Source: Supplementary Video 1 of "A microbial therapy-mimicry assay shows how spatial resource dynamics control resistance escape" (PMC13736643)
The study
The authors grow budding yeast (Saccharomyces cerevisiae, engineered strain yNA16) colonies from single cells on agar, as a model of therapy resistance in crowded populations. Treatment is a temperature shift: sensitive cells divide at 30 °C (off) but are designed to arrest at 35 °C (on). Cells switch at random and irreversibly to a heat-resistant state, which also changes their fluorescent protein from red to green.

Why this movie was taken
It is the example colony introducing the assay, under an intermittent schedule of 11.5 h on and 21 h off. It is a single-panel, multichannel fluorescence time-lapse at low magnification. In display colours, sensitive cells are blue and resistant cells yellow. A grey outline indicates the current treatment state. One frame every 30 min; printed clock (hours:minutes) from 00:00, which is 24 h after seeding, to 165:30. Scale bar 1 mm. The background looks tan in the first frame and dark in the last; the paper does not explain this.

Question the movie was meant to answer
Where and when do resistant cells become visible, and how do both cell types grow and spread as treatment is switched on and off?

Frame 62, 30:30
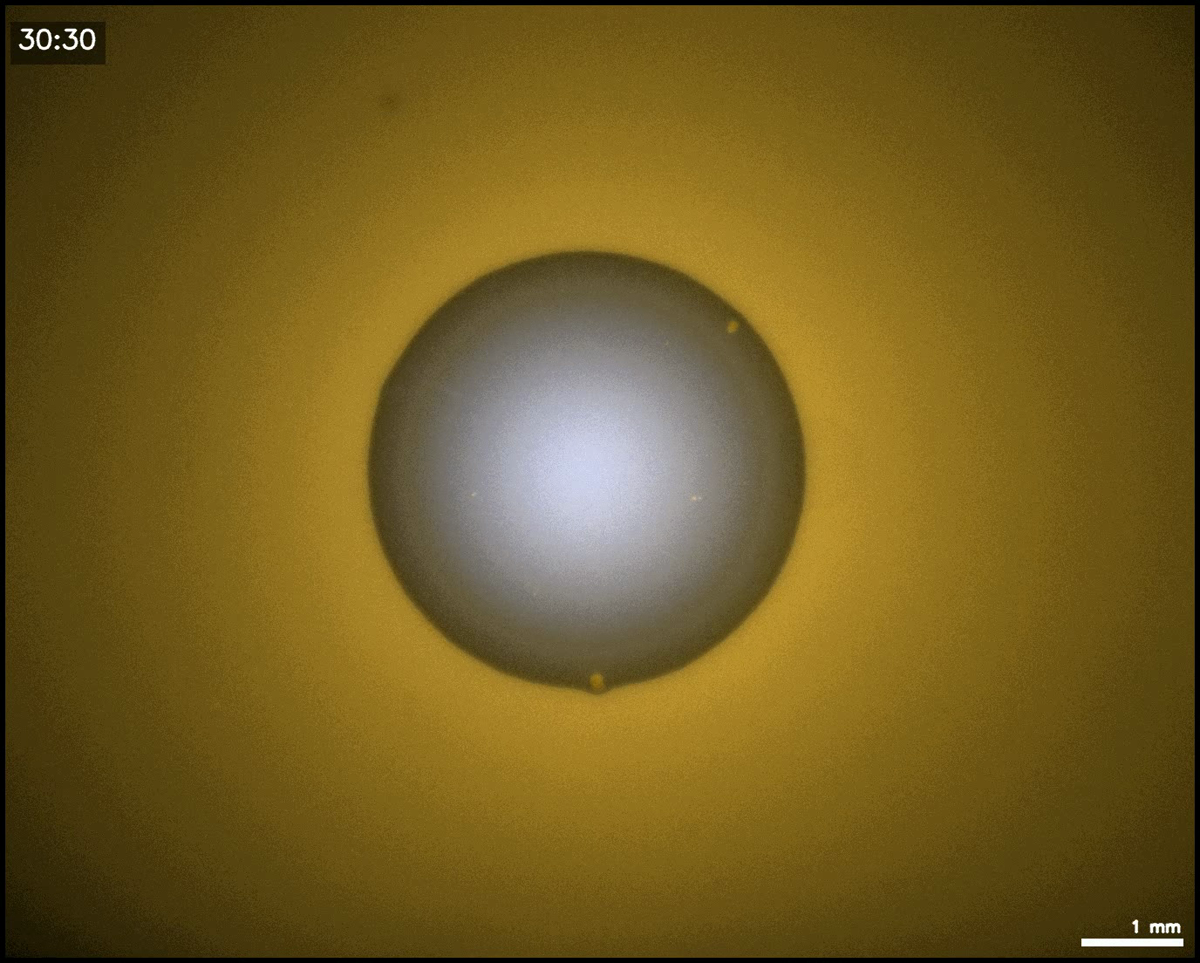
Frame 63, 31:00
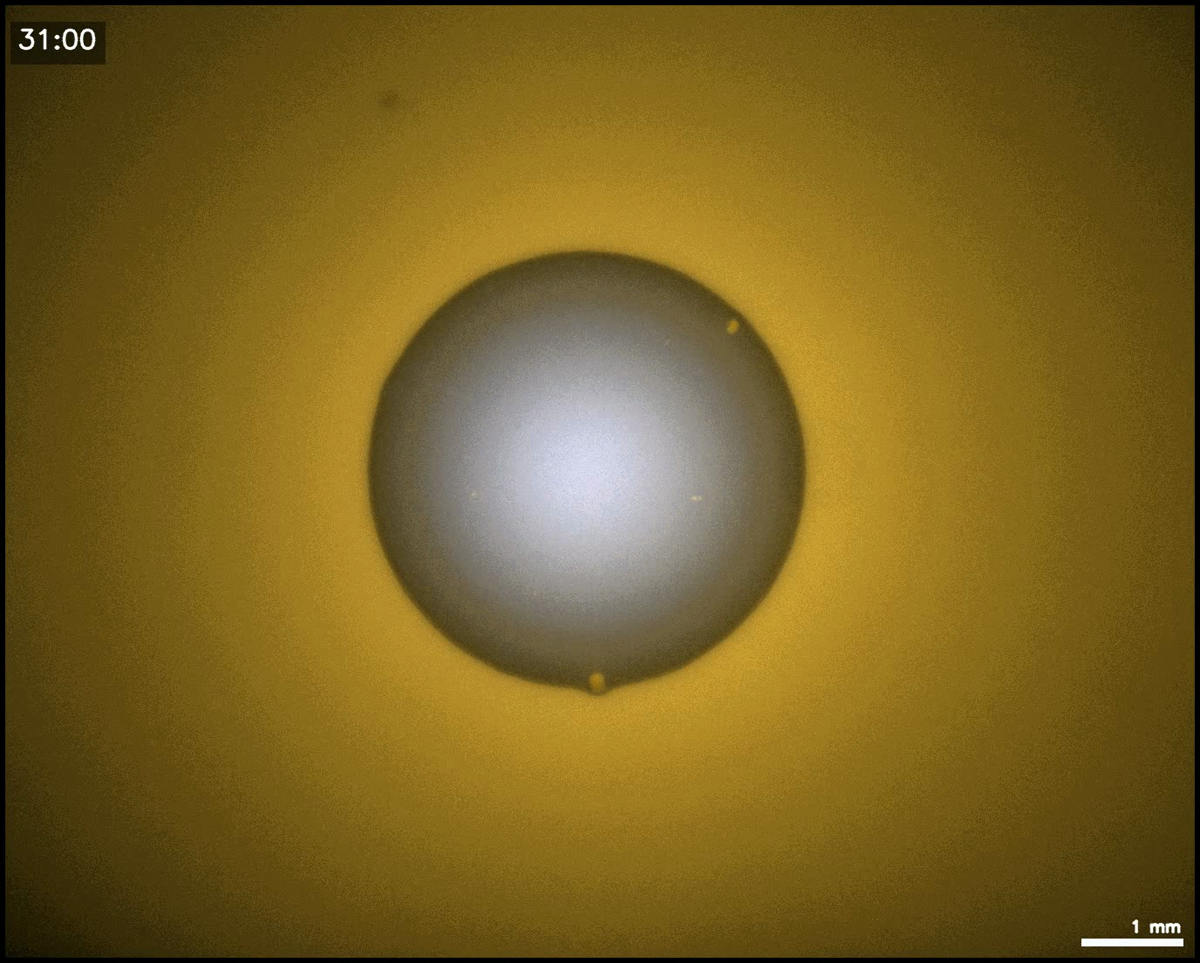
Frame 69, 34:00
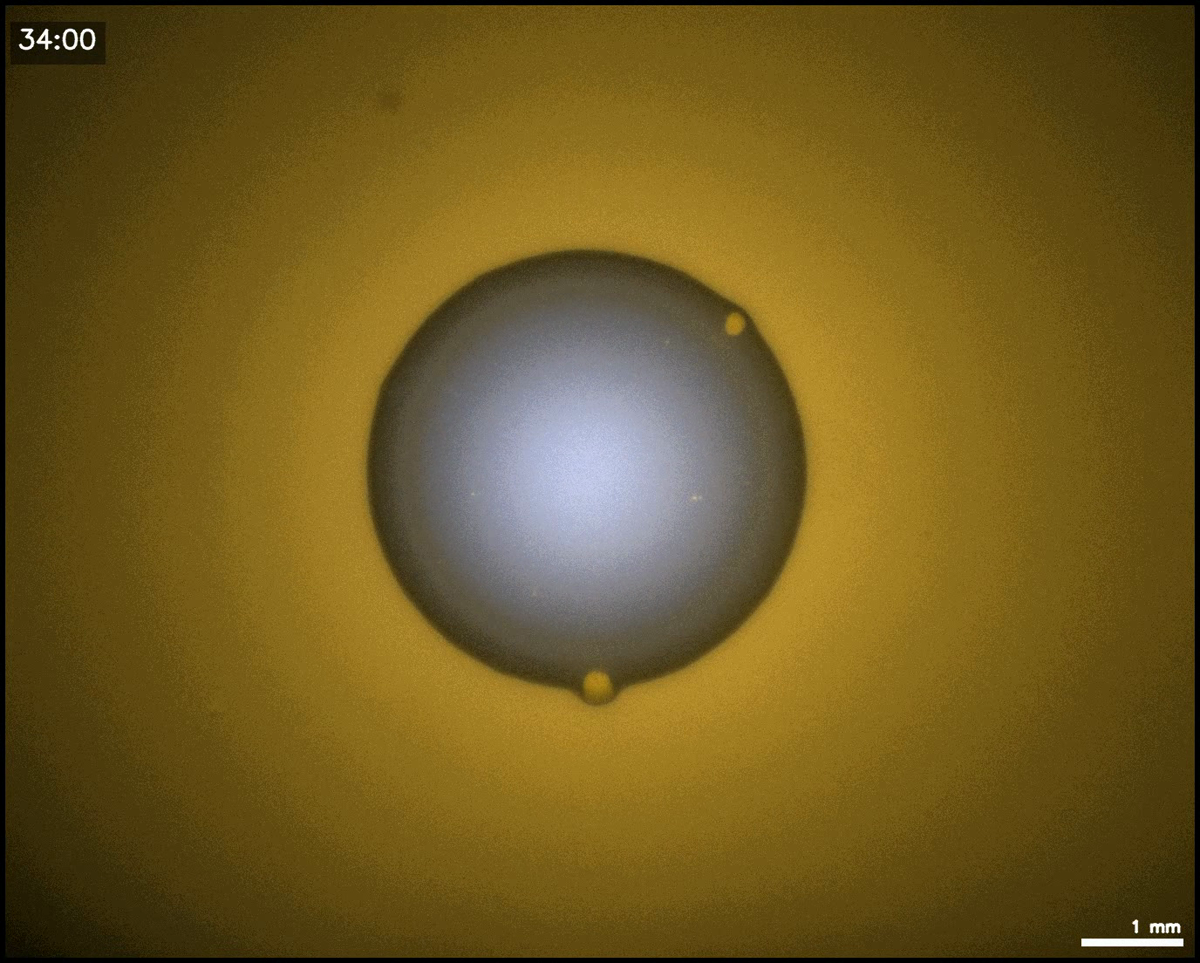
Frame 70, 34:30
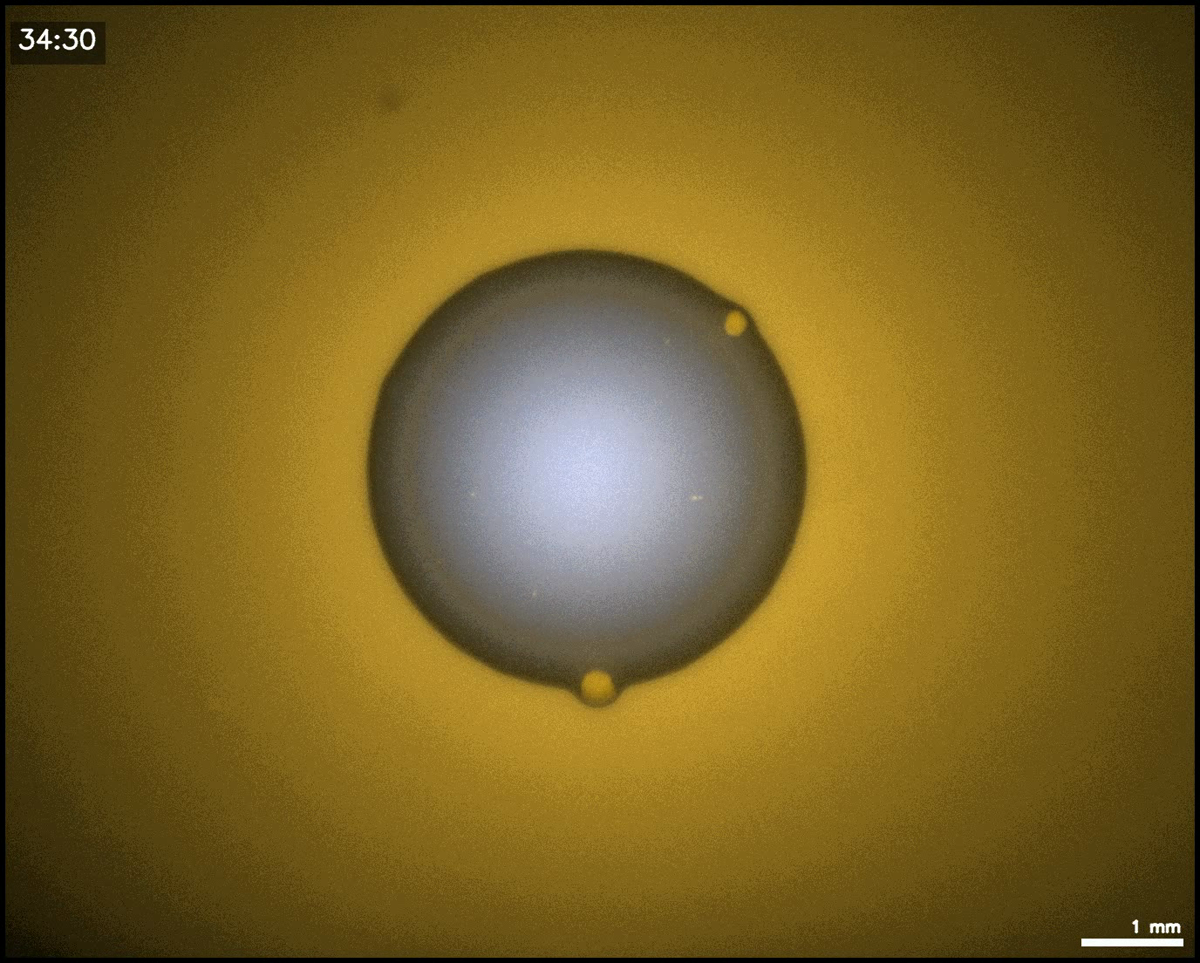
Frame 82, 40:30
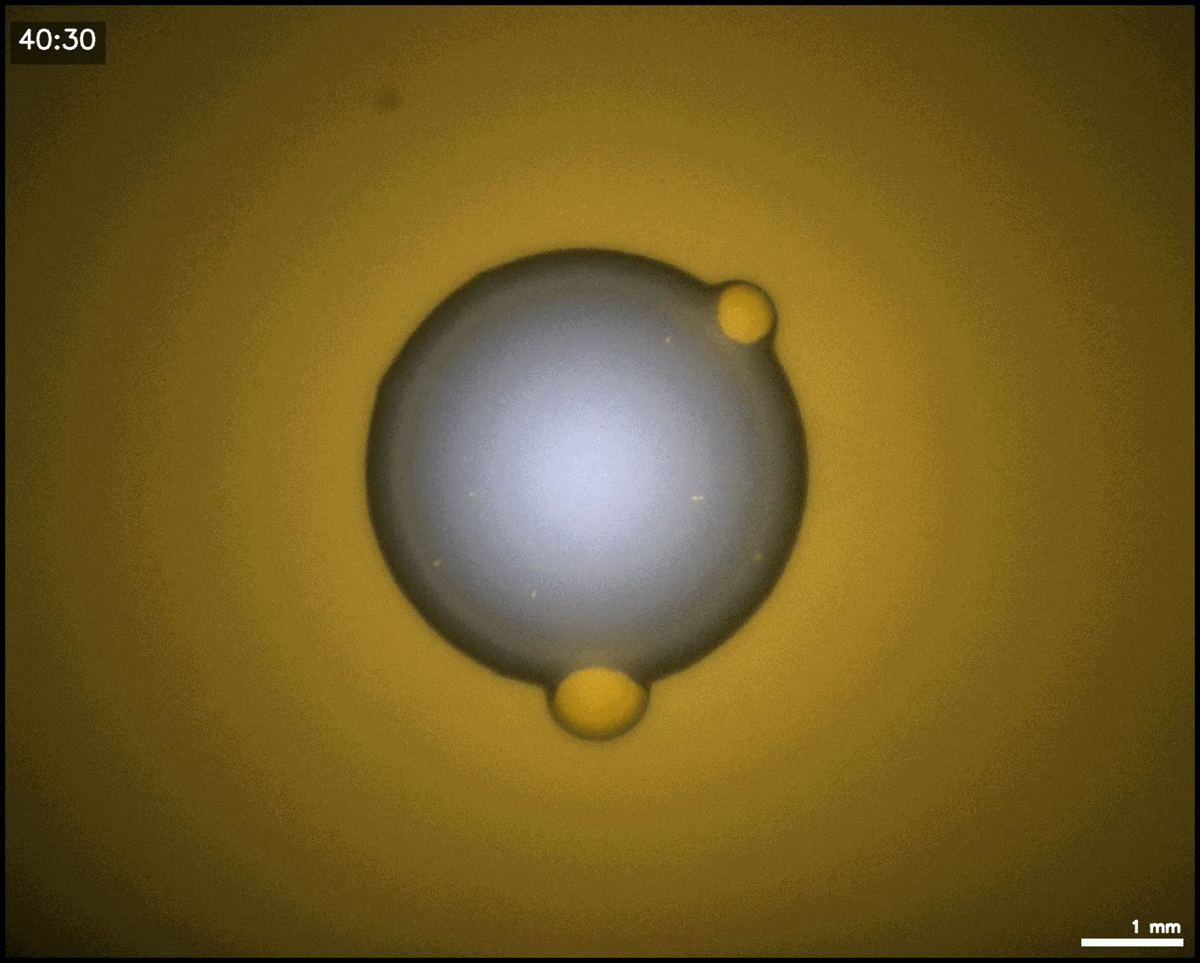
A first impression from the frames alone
Sensitive cells take about 18 h to resume spreading after an 11.5 h heat pulse, so they spread mainly during heating. Seen: after the first heating (outline gone by 30:00) the rim is nearly still until about 48:30. After the second (gone by 64:00) it only creeps until about 80:00. Arrest takes up to about 10 h to set in. Visible sensitive spread therefore straddles the starts of heating (50:30 and 83:00) and is nearly absent for most of each off period. Inference: off time of 21 h does not mean 21 h of sensitive growth, so this schedule may favour resistant clones much more than its duty cycle suggests. Slow rebuilding of the blocked function, checkpoint recovery, or survival of a minority could cause the lag. Agar cooling is unlikely to take this long.

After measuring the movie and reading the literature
Heat-stopped yeast restart about 17 hours late
In this colony, after each of two measured 12-hour heat pulses, the sensitive rim needed about 16-17 h to clearly resume spreading, so about two thirds of its advance fell in the next heating; the paper already measures, plots and models this lag.

Not tested, and first: there is no agar temperature record, viability count or single-cell view of the rim, so the cause of the delay cannot be decided from these movies. What can be measured is when the sensitive rim moves.

In the main colony the rim advanced about 6.9 px/h (101 px = 1 mm), took 9-11 h of heating to come nearly to rest, and stayed at 0.2-0.4 px/h for hours after the outline went off. It clearly sped up 16.5 and 17.0 h after the two pulses measured. A stricter broken-line fit puts the first faint upturn earlier, at 12.5 and 15.5 h, so 18 h is a fair but upper description. Speed peaked 2.5-3.5 h into the next heating.

A lag appears in 3 of 3 other pulsed movies and not in the untreated one. The claim that sensitive cells spread mainly during heating is narrower: it holds in 5 of 5 measured cycles with marked pulses of 9.5 or 12 h (52-73% of advance), but in 0 of 3 cycles of the 4/18 colony (30-33%), although that still exceeds the heated share of time.

I favour a slow recovery intrinsic to sensitive cells. One resistant clone in the same dish kept growing at about 5 px/h through the second off period, and the delay depends on pulse length, which slow cooling would not readily give. Two further clone tracks failed, so the clone control is n = 1. Death with regrowth from survivors remains open; the scalloped rim is not diagnostic, since it also forms in 4/18, where spreading never stops.

The paper has this already. It reports a "substantial regrowth lag" and its cost, gives on, lag and off delays, plots the velocity curve with a 17-18 h lag after 14 h of heat in Supplementary Fig. 1a, shows sensitive growth peaking at the heating bars in Supplementary Fig. 8e, and models recovery in Supplementary Fig. 11. Main figures could not be viewed. Whether the schedule favours resistant clones was not tested here; the paper argues it.

One residue may be new: the delay lengthens with pulse length, 12.5, 13.5, 16.5 and 18.0 h for marked pulses of 4.5, 9.5, 12 and 15 h, while the model fixes 11 h. It rests on one colony per length, later cycles vary (8-10.5 h in 4/18 cycle 3), and the authors' own plot implies it. A brief speed-up at heating onset is mixed: 4 of 5 first heatings, 5 of 8 reheatings. The nearest outside paper opened, PMC10130656, describes stress and ribosome loss in arrested yeast, not this lag. Low interest.

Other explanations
(a) Agar warm for many hours: about 0.05. For: no log. Against: lag differs with pulse length; a thermal time constant should be similar after every pulse (inference).
(b) Nutrient or dryness limit at the rim: about 0.05. Against: untreated rim and the NE clone keep advancing; but the clone grows at a different position.
(c) Many rim cells die and survivors regrow: about 0.3 as contributor. For: rim smooth before the lag, scalloped after, in main and 14-h movies. Against: authors call the arrest reversible. However 4/18 also scallops without ever stopping, so shape is not diagnostic. No viability data.
(d) Tracking or drift: about 0.01; kymographs show the plateaus by eye.
(e) Heating itself speeds the unarrested rim: about 0.4 as contributor. Speed 1 h after onset minus extrapolation: first heating above in 4 of 5 (+0.7 to +1.1 px/h), below in the 14-h movie (-0.4); none in untreated. Reheating: above in 5 of 8 (+2.3, +1.3, +0.5, +0.25, +0.2), below in 3 of 8 (-0.8 main 83 h; -0.3, -0.2 in 4/18). Mixed.

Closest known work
PMC13736643 (source, opened): same lag, measured, plotted and modelled. Left as possibly new: only that lag rises with pulse length, where the model fixes 11 h. PMC10130656 (opened at passages): nearest outside paper; yeast cdc-ts arrests lower ribosome content, induce a stress response, and viability is tested over 9 h; liquid culture, no colony regrowth lag in passages read. PMC13155453 and PMC6510831 (search openings only, not opened): regrowth delay after a bacteriostatic inhibitor; review of lag duration.

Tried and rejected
Drift as cause. Ageing of the colony (untreated). A universal reheating kick: 5 of 8 above, 3 of 8 below. 'Mainly during heating' as a general rule: fails in 4/18, 0 of 3 cycles. South clone and 9/18 north clone tracks failed at the frame edge and were discarded. Cycles after about 95 h in main not used (clones overrun rays). First lag fit crashed and was rerun. First-submission statement that the bump is up to 15% in most treated movies is replaced by the counts in rivals (e).

